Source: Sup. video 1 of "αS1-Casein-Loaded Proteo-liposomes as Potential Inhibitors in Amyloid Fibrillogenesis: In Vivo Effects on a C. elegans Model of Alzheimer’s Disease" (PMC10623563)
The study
The authors load the milk protein αs1-casein into lipid vesicles and test free casein, empty vesicles and loaded vesicles on wild-type worms and on transgenic worms expressing human Aβ peptide in muscle. They score movement in liquid with a thrashing assay.

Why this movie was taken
It is the wild-type, mock-treated control for that assay. Five wild-type (N2) animals are filmed. Animals were treated in liquid culture from synchronized eggs until young adult, then moved to fresh bacteria-seeded plates each day for 3 days. For the assay they were put in 7 µL of M9 buffer in a clock glass, left 5 min, and recorded for 30 s. A thrash is counted at each change of direction relative to the body's long axis. Single view, no fluorescent marker; colours report nothing. The file has 419 frames; no clock or scale bar is visible in the frames shown, and no scale is stated.

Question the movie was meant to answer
How do mock-treated wild-type worms move in liquid, and how often does each animal change bending direction?

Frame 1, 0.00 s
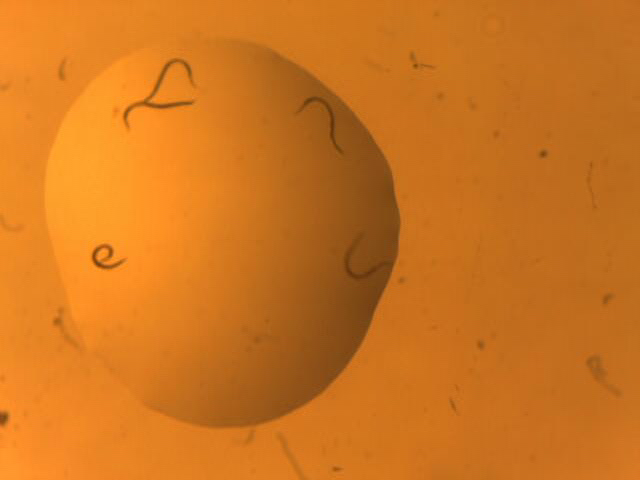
Five adult wild-type worms are confined in a small drop of M9 buffer, where each swims by bending its body alternately to the dorsal and ventral sides. From other work, cholinergic motor neurons contract the body-wall muscle on one side while GABAergic neurons relax the opposite side, and stretch feedback helps pass the bend along the body. In water, low resistance favours fast, long-wavelength, C-shaped bends, typically around one to two cycles per second, rather than the slower S-shaped waves of crawling. Thrash rate therefore reads out the whole neuromuscular chain. Human Aβ made in muscle would be expected to weaken it, and these mock-treated animals, without the transgene, set the healthy baseline.

The worms are caught in different postures, so their bending is not synchronized: two touch or cross near the drop's edge, two others hold curved shapes with a bend reversing along the body, and one is curled into a tight loop. That loop shows that its muscles can shorten strongly along one side, but a single frame cannot tell a passing deep bend, perhaps part of a turn, from a sustained coil. The animal at the drop's margin may be constrained there by surface tension. Rate and direction changes need later frames.

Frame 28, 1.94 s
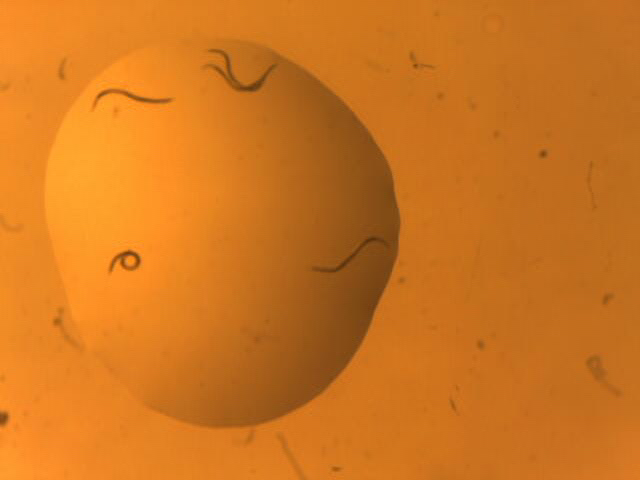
All five worms are thrashing vigorously, so command, transmission and muscle force appear intact. The animal beside the margin alternates bend direction between successive views, giving about six changes in 1.9 s, roughly three per second. This is a provisional minimum because faster reversals could fall between views. Contact with the drop's edge evidently does not stop it bending.

The coiled worm resolves the earlier question: it opens, bends the opposite way, recoils at about 1 s, then opens and recoils again. The loop is therefore a recurring deep bend rather than a fixed coil. It seems to form on the same side each time, perhaps because dorsal and ventral drive are unequal or the animal is trying to turn, and it travels little.

Of the two worms first touching, one swims toward a third animal and overlaps it, while the other stays behind. The aligned bends of the overlapping pair could reflect physical coupling or chance. Several bodies carry S-shaped bends, so their swimming is not purely C-shaped.

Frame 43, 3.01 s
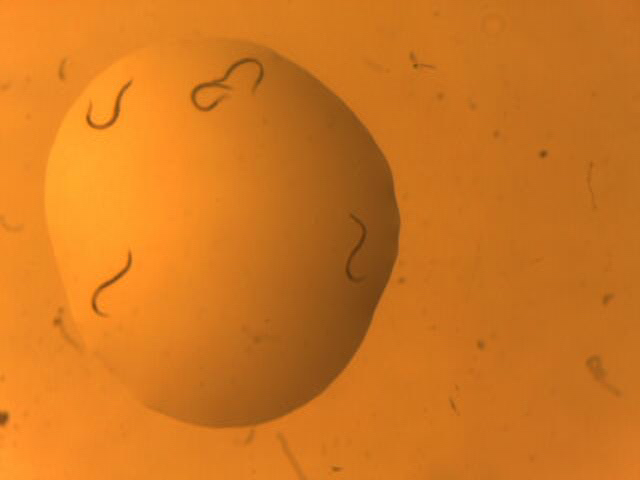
All five worms keep swimming, but deep coiling passes from one animal to another. The previously coiled worm unwinds within about 0.4 s, bends to its other side, then makes only an open C toward the loop side. Meanwhile, the worm near the opposite margin curls from an extended S into a tight spiral that lasts about half a second, and is an S again by 3.01 s, in a new orientation. That resembles the deep turns known in other studies of *C. elegans* locomotion: muscle on one side probably stays active longer before the opposite side takes over. Because a second animal does it and recovers, a persistent dorsal–ventral imbalance peculiar to the first is less likely. Such turns also cost thrashes: the spiralling animal misses about two direction changes while it stays curled.

The uncoiled worm and the lone swimmer near the upper margin each complete a cycle in about 0.65 s, some 3 direction changes per second. The overlapping pair loses its aligned posture within 0.2 s and later partly matches again, so contact does not firmly lock their rhythms.

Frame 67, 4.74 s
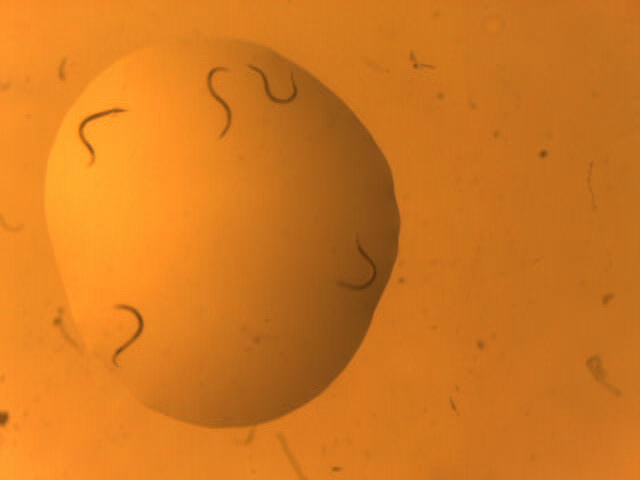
All five worms keep thrashing, and deep bending proves a shared part of their swimming, because a third animal, one of the formerly overlapping pair, now coils. After separating by 3.30 s, it hooks one end, tightens into a spiral by 3.88 s, and is an open S by 4.16 s before bending the other way. The hooked end leads the coil, which would fit the head muscles holding one side contracted while the bend spreads back, though head and tail cannot be told apart here.

The worm at the lower margin meanwhile switches sides steadily, about 3.2 times per second. It makes about two switches while the coiler stays bent to one side, supporting the idea that deep turns cost thrashes. The worm at the shaded margin folds into a hairpin on one side near 3.6 s and closes a brief teardrop loop on the other at 4.02 s, so one animal can bend deeply to either side. The former pair touches again near 4.16 s, yet both keep alternating, so brief contact does not halt their rhythm.

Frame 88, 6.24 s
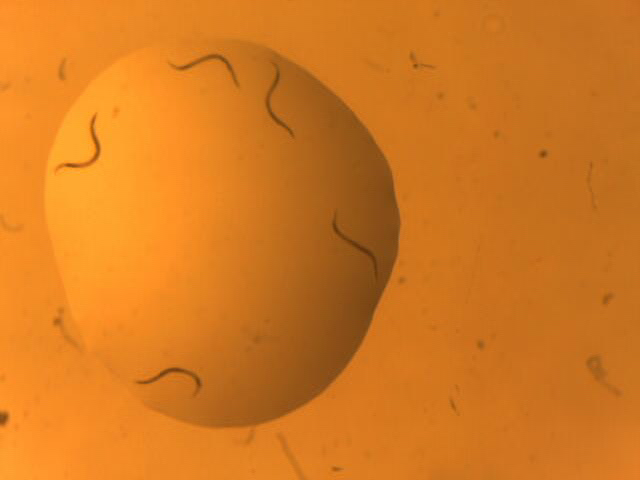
All five worms sustain the rhythm, and the animal nearest the upper-left margin gives the clearest timing yet: its bent posture at 4.74 s recurs at 5.45 s and again at 6.03 s, with opposite bends between. If each return is one cycle, that is about 3.1 direction changes per second, within the earlier range, with some variation from cycle to cycle.

Deep bends remain brief. One of the two neighbours at the top hooks an end at 5.45 s, closes it into a small loop by 5.74 s and is an open S by 6.03 s. The far-margin worm passes from hairpin to loop to extended S and back to a hairpin, yet stays near the edge, so it probably spends its strokes on turning. The lower worm advances by most of a body length along the margin, so its bends yield net thrust. The top neighbours touch and part repeatedly without either stopping, which again argues that each worm's own circuit sets its rhythm.

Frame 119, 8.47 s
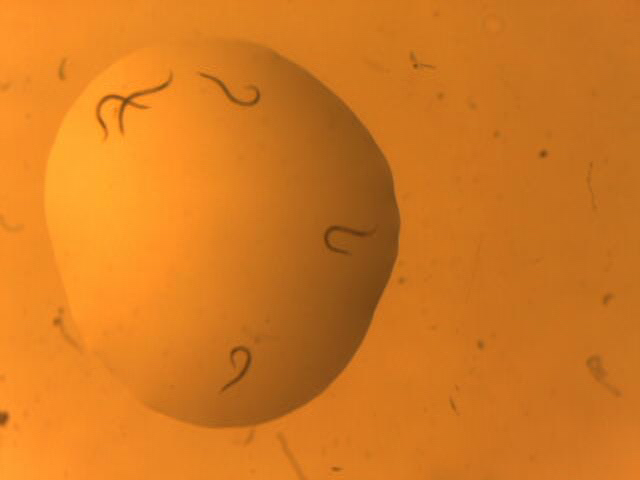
All five worms keep swimming, and the worm near the shaded margin now shows that deep coiling can be built into the rhythm. It coils at 6.60, 7.32 and 8.11 s, each time toward the same body side, and bends the other way between. Muscle drive therefore still alternates but is stronger or longer on one side. Its earlier loop at 4.02 s fell on the opposite side, so this looks more like a temporary turning state than a lasting dorsal–ventral imbalance. It takes about 0.8 s per cycle while its neighbours take about 0.5 s or less, so its rhythm is slowed rather than interrupted. The other four seem to beat about 1.4 times faster than before, starting near 5.8 s and ending near 8.4 s together, so frames were probably skipped and only rates relative to one another are safe here.

The left-margin worm closes a loop at 6.7–6.96 s, reopens by 7.32 s, then touches and crosses the upper swimmer. That swimmer switches sides faster than any other animal, with shallower bends, and advances by more than a body length. The lower worm loops at 7.61 and 8.04 s while it advances along the margin, so deep bends and thrust can go together.

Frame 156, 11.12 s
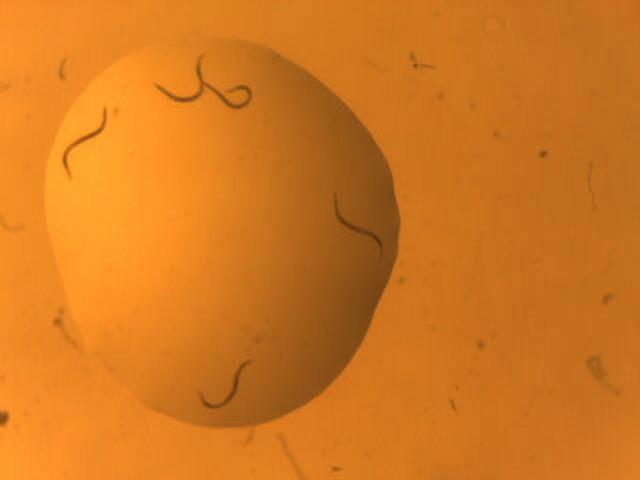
All five worms keep swimming, and the one near the shaded margin leaves its repeated coiling. It makes one more deep, almost closed hook near 9.04 s, on the same side as its coils, then alternates shallow arches and extended S shapes of nearly equal depth through 11.12 s, sometimes reaching the drop's edge. Its strong one-sided bias was probably a temporary turning state, which weakens the idea of a lasting dorsal–ventral asymmetry.

The left-margin worm completes two full cycles between 8.90 and 10.3 s, about 0.71 s each, or 2.8 direction changes per second, close to the earlier estimates.

The crossed pair has separated by 8.90 s, and one swims along the upper margin until it touches the neighbour there. That neighbour loops at about 8.8 and again at 10.05 s, both toward the same side and both before it is touched, then forms a loop during contact at 11.12 s, so touch is not required for a deep bend. Between 9 and 10 s it takes about 1.2 s per cycle, while the left-margin worm needs 0.71 s. Its deep turning therefore clearly costs thrashes.

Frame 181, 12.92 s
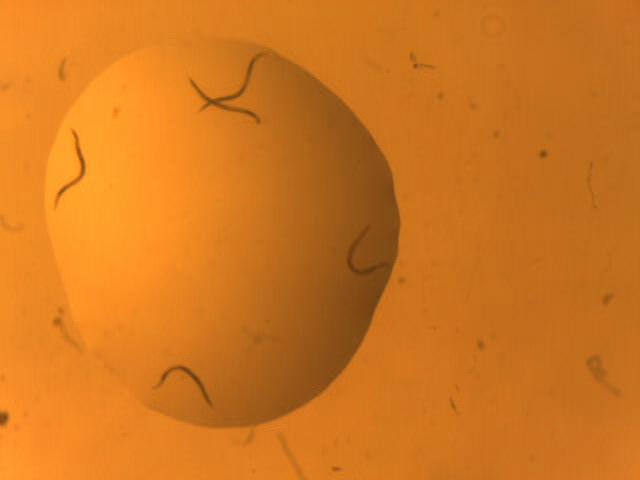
Three unobstructed worms, at the left, shaded and lower margins, now swim at nearly the same rate. Each completes a full cycle in about 0.65 s, or 3.0 to 3.1 direction changes per second, and none of them closes a coil. The match probably reflects similar motor circuits and muscle working against the same fluid load; the worms are apart, so it need not mean coordination.

The left-margin worm gains less than half a body length, because much of each stroke goes into side-to-side motion. The shaded-margin worm alternates shallow S shapes until 12.63 s, then folds into a deeper hairpin by 12.92 s. Its deep bending therefore returns intermittently, again arguing for a passing turning state. The upper pair parts at 11.41 s, then crosses again from 11.70 s onward. Both keep changing shape, so even prolonged contact does not stop their thrashing.

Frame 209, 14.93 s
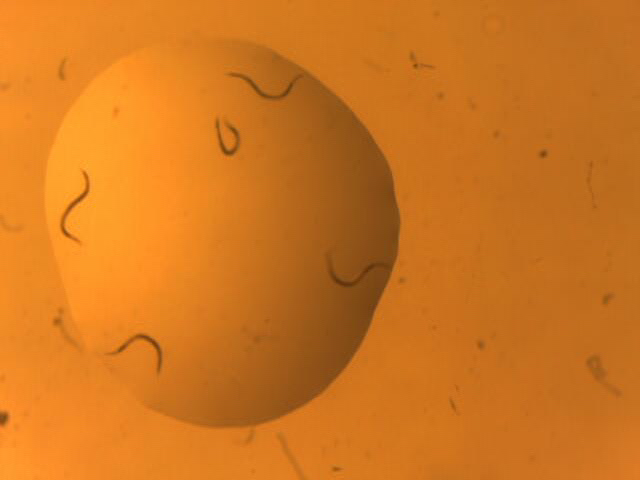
Three unobstructed worms keep one steady rate while one of the crossed pair turns deeply. The left, lower and shaded-margin animals switch sides about 3.1 to 3.2 times per second, as before, so there is no sign of fatigue.

The worm crossing the upper-margin swimmer hooks one end from about 13.0 s and stays looped without unwinding until about 13.7 s, while its partner's leading bend switches sides. That directly shows a deep turn costing thrashes. It opens by 13.92 s, leaves its partner by 14.28 s, then hooks one end and folds into another loop by 14.8 s. The second loop forms without contact, so its own circuit probably generates it.

The shaded-margin worm folds into a hairpin toward the same side once per cycle, at about 12.9, 13.5, 14.1 and 14.8 s. These hairpins stay about equally deep, so its one-sided drive persists at full pace instead of fading: a bias need not slow the rhythm when no coil closes. The lower worm gains over half a body length in three cycles, so its alternating bends still yield net thrust.

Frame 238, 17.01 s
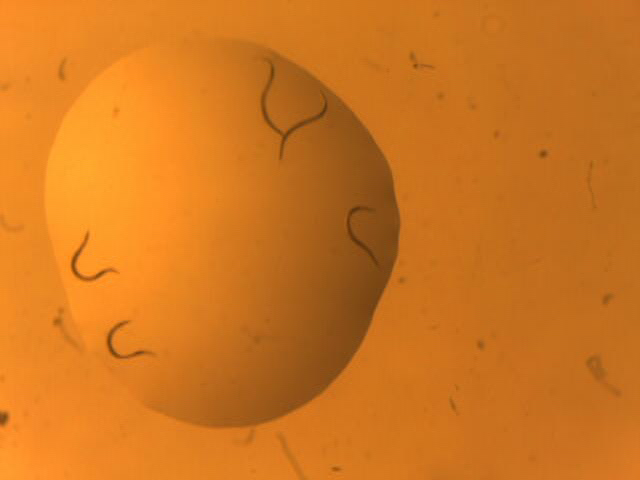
All five worms keep thrashing, and two now probably reveal which way their bending waves run. The left-margin worm switches sides at least six times in 2.1 s (about 3 per second), while gaining over half a body length. The shaded-margin worm, after swinging lengthwise along its margin, also advances. In both, the deeper bend usually lies nearer the leading end and the trailing part stays straighter. In other studies of *C. elegans*, forward waves start at the head and weaken toward the tail, driven by B-type motor neurons; that would make the leading ends heads.

The shaded worm's hooks grow deeper from about 15.4 to 16.7 s, still mostly toward one side, so its one-sided drive strengthens again without closing a loop. The lower worm, which earlier gained distance, instead reorients through hooks and open C-shaped bends with little progress, so rhythm alone does not guarantee travel.

The looped upper worm opens within 0.36 s and meets its neighbour by 15.93 s. Both keep changing shape through repeated contact, without coiling.

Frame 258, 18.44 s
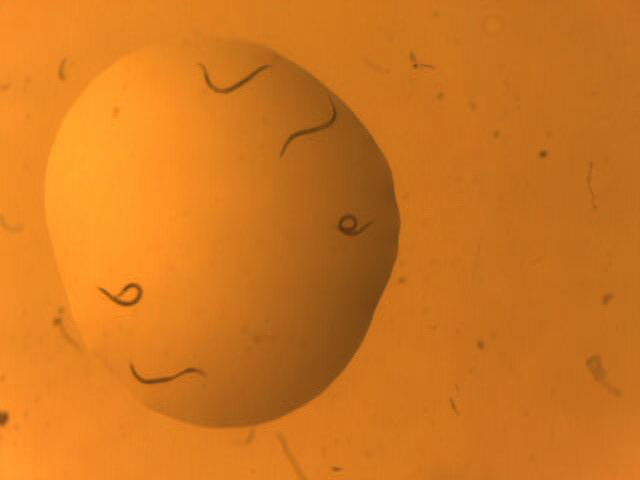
All five worms keep swimming, and three now show a common cycle of about 0.7–0.8 s, roughly 2.5 to 2.9 direction changes per second. They are the lower worm and the upper neighbours. In the lower animal a bend appears as a hook at the leading end, spreads into a mid-body C 0.2 s later, and then gives way to the opposite bend, supporting a wave running backward from the presumed head.

The left-margin worm loops at 17.73 s, opens within 0.2 s facing about a quarter turn away, and loops again toward the same side by 18.44 s. The loops appear to be a biased rhythm that steers it, probably through stronger or longer muscle drive on one side.

The shaded-margin worm closes a loop near 17.5 s, reverses its bend, and by 18.23 s coils tightly toward the opposite side. Deep drive thus passes from one side to the other within a single half-cycle, so this animal has no fixed bias: whichever side is active can overshoot. The upper pair separates, and both keep thrashing.

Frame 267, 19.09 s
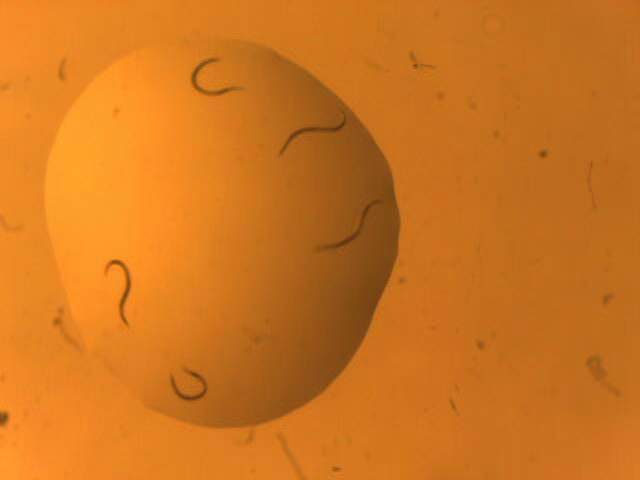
All five worms keep thrashing, and closely spaced postures now settle the rate concern for one of them. The upper swimmer near the right margin passes through one opposite bend and regains its 18.44 s posture at 19.09 s. That cycle of about 0.65 s, or 3.1 direction changes per second, leaves little room for hidden faster reversals.

The lower worm shows the travelling wave most clearly. An arch at one end at 18.52 s reaches mid-body by 18.66 s and the far end by 18.80 s, as the opposite hook forms at the starting end. If it is swimming forward, that end is the head, with each segment probably recruiting the next through stretch feedback.

The left and shaded-margin worms uncoil and bend oppositely by 18.88 s, so their loops are deep phases of the rhythm. The other upper worm hooks, closes a loop by 18.95 s and opens into a C by 19.09 s, apparently with its leading end turned around. That bend persists while its neighbour reverses, again suggesting that some deep turns cost thrashes.

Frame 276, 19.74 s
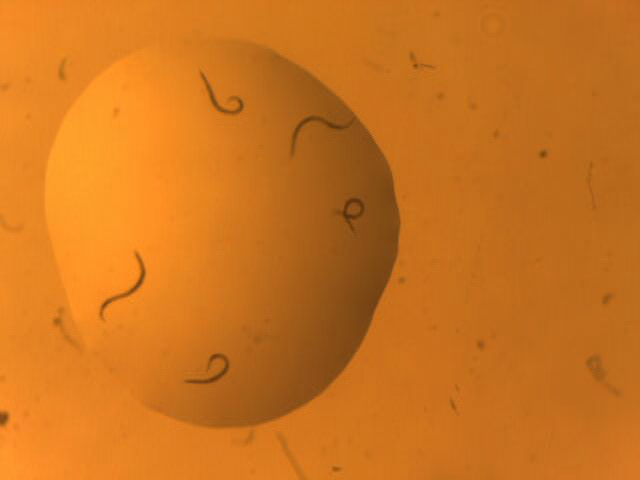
Four of the five worms pass through deep coils here, yet the coils fit into the rhythm differently. The left-margin worm hooks one end, closes a loop by 19.31 s, and is an open S with an opposing bend by 19.52 s, so this coil adds little delay. The shaded-margin worm instead starts a hook at 19.23 s and tightens it for about 0.5 s until its ends cross. Its upper neighbour meanwhile swaps an upward hook for the opposite arch. That again suggests a prolonged turn costs thrashes, probably because muscle on one side stays contracted while the switch is delayed.

The lower worm goes from loop to opposite arch at 19.31 s and into a new loop, apparently on the same side, by 19.74 s, so its alternation continues with a bias.

The other upper worm bends its new leading end one way, then curls it the other while the rest stays fairly straight. This fits bends starting at the presumed head and supports the earlier reading that it turned around.

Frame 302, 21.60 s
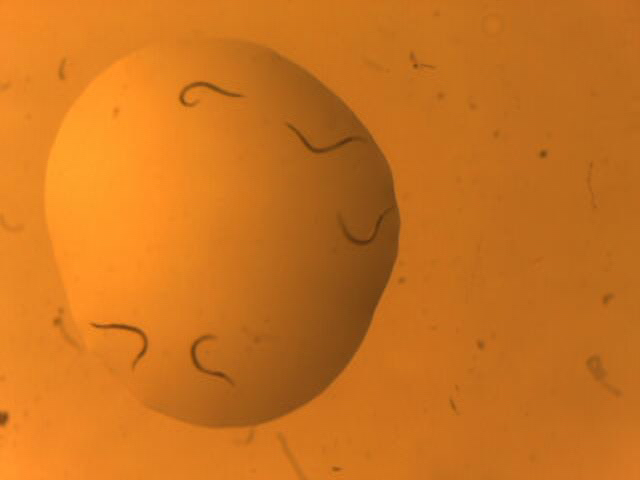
All five worms keep thrashing, and the coils of the last interval give way to more open strokes in most of them, supporting deep bending as a passing state. The left-margin worm reverses its bend in each successive view, six times in 1.9 s (about 3.2 per second), without coiling, and moves more than half a body length toward the lower worm. Balanced dorsal and ventral drive probably lets its strokes yield thrust rather than turning.

The shaded-margin worm opens its coil into an S within 0.3 s, then repeats two different postures at intervals of about 0.65 s, or 3.1 changes per second. The prolonged turn therefore leaves no obvious slowing behind it. The lower worm bends oppositely by 20.02 s, loops again at 20.67 s, and then opens into hooks and a C, changing heading more than position.

The upper worm closes its curl into a loop at 20.02 s and reopens by 20.38 s. At 20.67 s a hook forms at one end and a similar-sided bend occupies mid-body by 20.96 s, which would fit a travelling wave, though the views are sparse.

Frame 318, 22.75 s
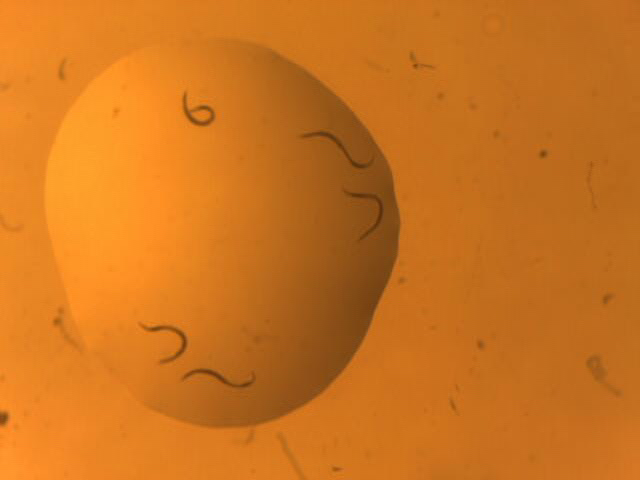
All five worms keep thrashing, and the upper swimmer near the right margin shows that a healthy travelling wave need not move the animal. Its bend begins as a hook at the margin-facing end, passes through mid-body as the opposite bend follows, and the three postures return about 0.75 s later, or 2.7 direction changes per second. If that end is the head, it is swimming forward, but it gains almost nothing, probably because the drop's surface blocks it. A thrash count still captures this motor output; distance travelled would miss it.

The left-margin worm beats at nearly the same rate, about 2.8 changes per second, yet advances roughly half a body length. Its deeper bends fall on one side, first a hairpin at 21.96 s and then a closed loop at 22.68 s, so bias and thrust can coexist. The lower worm beside it folds almost into a ring near 22.25 s and reopens.

The upper worm loops at 21.82 s, straightens to a shallow S by 22.39 s, then hooks and closes another loop by 22.75 s, showing that deep turning still returns intermittently. The shaded-margin worm alternates fastest, about 3.2 per second, while rotating in place.

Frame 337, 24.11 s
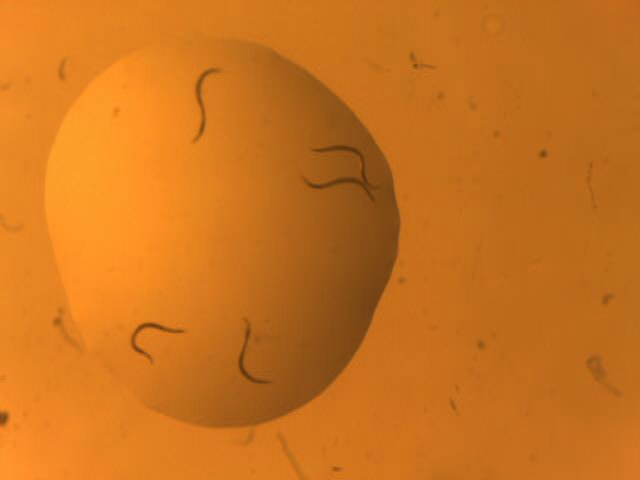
All five worms keep thrashing, and the upper swimmer and shaded-margin worm reach each other at about 23.1 s without either stopping. They do not arrive with the same rhythm: in the preceding cycles the shaded worm took about 0.62 s and the swimmer about 0.73 s. In other studies crowded worms can synchronize by bumping, but once these two overlap their strokes are too hard to separate to test that here. The shaded worm moves away from its earlier place at the drop's edge without losing its rhythm.

The lower worm folds into hairpins at 22.97 and 23.68 s, with opposite open bends at 23.40 and 24.11 s. Its drive is uneven but alternates on time, about 2.9 changes per second, and its body swings about a quarter turn, fitting biased strokes that steer.

The upper worm unwinds and bends oppositely by 23.18 s, then tightens a new hook from 23.68 to 23.97 s before opening. The last loop had turned it around: bends now start at its upper end, where this loop forms, and after it they start at the lower end. Each loop thus reverses its heading, at about 1.1 s per cycle, so turning costs it many strokes.

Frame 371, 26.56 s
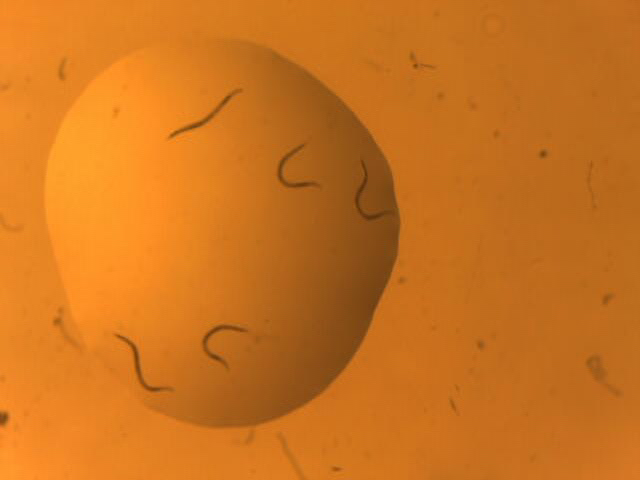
All five worms keep thrashing, and the difference between beating and travelling shows clearly in the former pair. They change shape through contact until 25.77 s, then one swims away from the drop's edge, hooking its inward end as it goes, which fits a head-led wave. Its partner stays at the margin, where a bend at 25.77 s reverses at 26.12 s and returns at 26.56 s: about 0.8 s per cycle, or 2.5 changes per second, with little net travel. The animal that left beats faster, about 3 per second, so the drop's surface may load the one pressed against it, although the two may simply differ.

The central lower worm alternates sides from 24.90 to 26.56 s and advances toward its hooked end, supporting that end as its head.

The upper worm hooks its lower end at 24.55 s, loops at 24.90 s, then hooks its upper end at 25.33 and 26.12 s with an opposite bend between. Bends start at the lower end before the loop and at the upper end after it, so the animal turned around through the loop. Its shallow S at 26.56 s shows that the deep bending has again passed.

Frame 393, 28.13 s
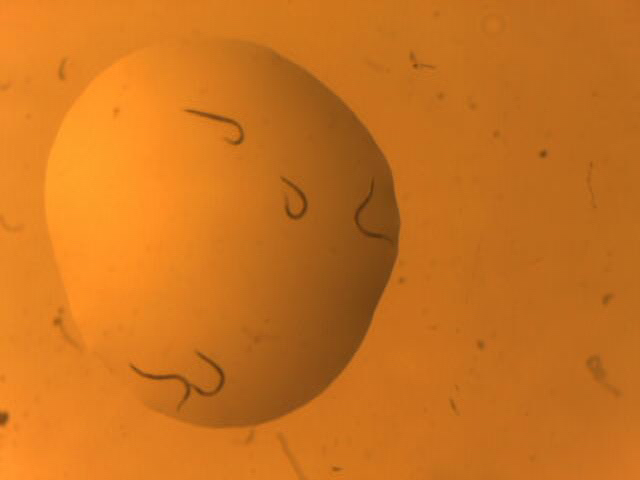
All five worms still thrash near the end of the recording, with no sign of exhaustion. The two lower worms each reverse the bend near the leading end about five times in 1.57 s (3.2 per second). They swim toward each other, touch by 27.85 s and keep bending, so contact again fails to halt the rhythm.

The margin worm cycles through three postures in about 0.75 s, or 2.7 changes per second, still the slowest of the five; the others take about 0.63 to 0.67 s. Surface confinement may load it, but individual variation is possible.

Its former neighbour advances about 0.4 body lengths. A bend at its leading end at 27.63 s lies mid-body by 27.85 s as the opposite bend starts behind it, then that bend deepens into a near-loop, fitting a head-led wave.

The upper worm's deep bends all fall on one side, and its heading swings that way, supporting steering by biased muscle drive.

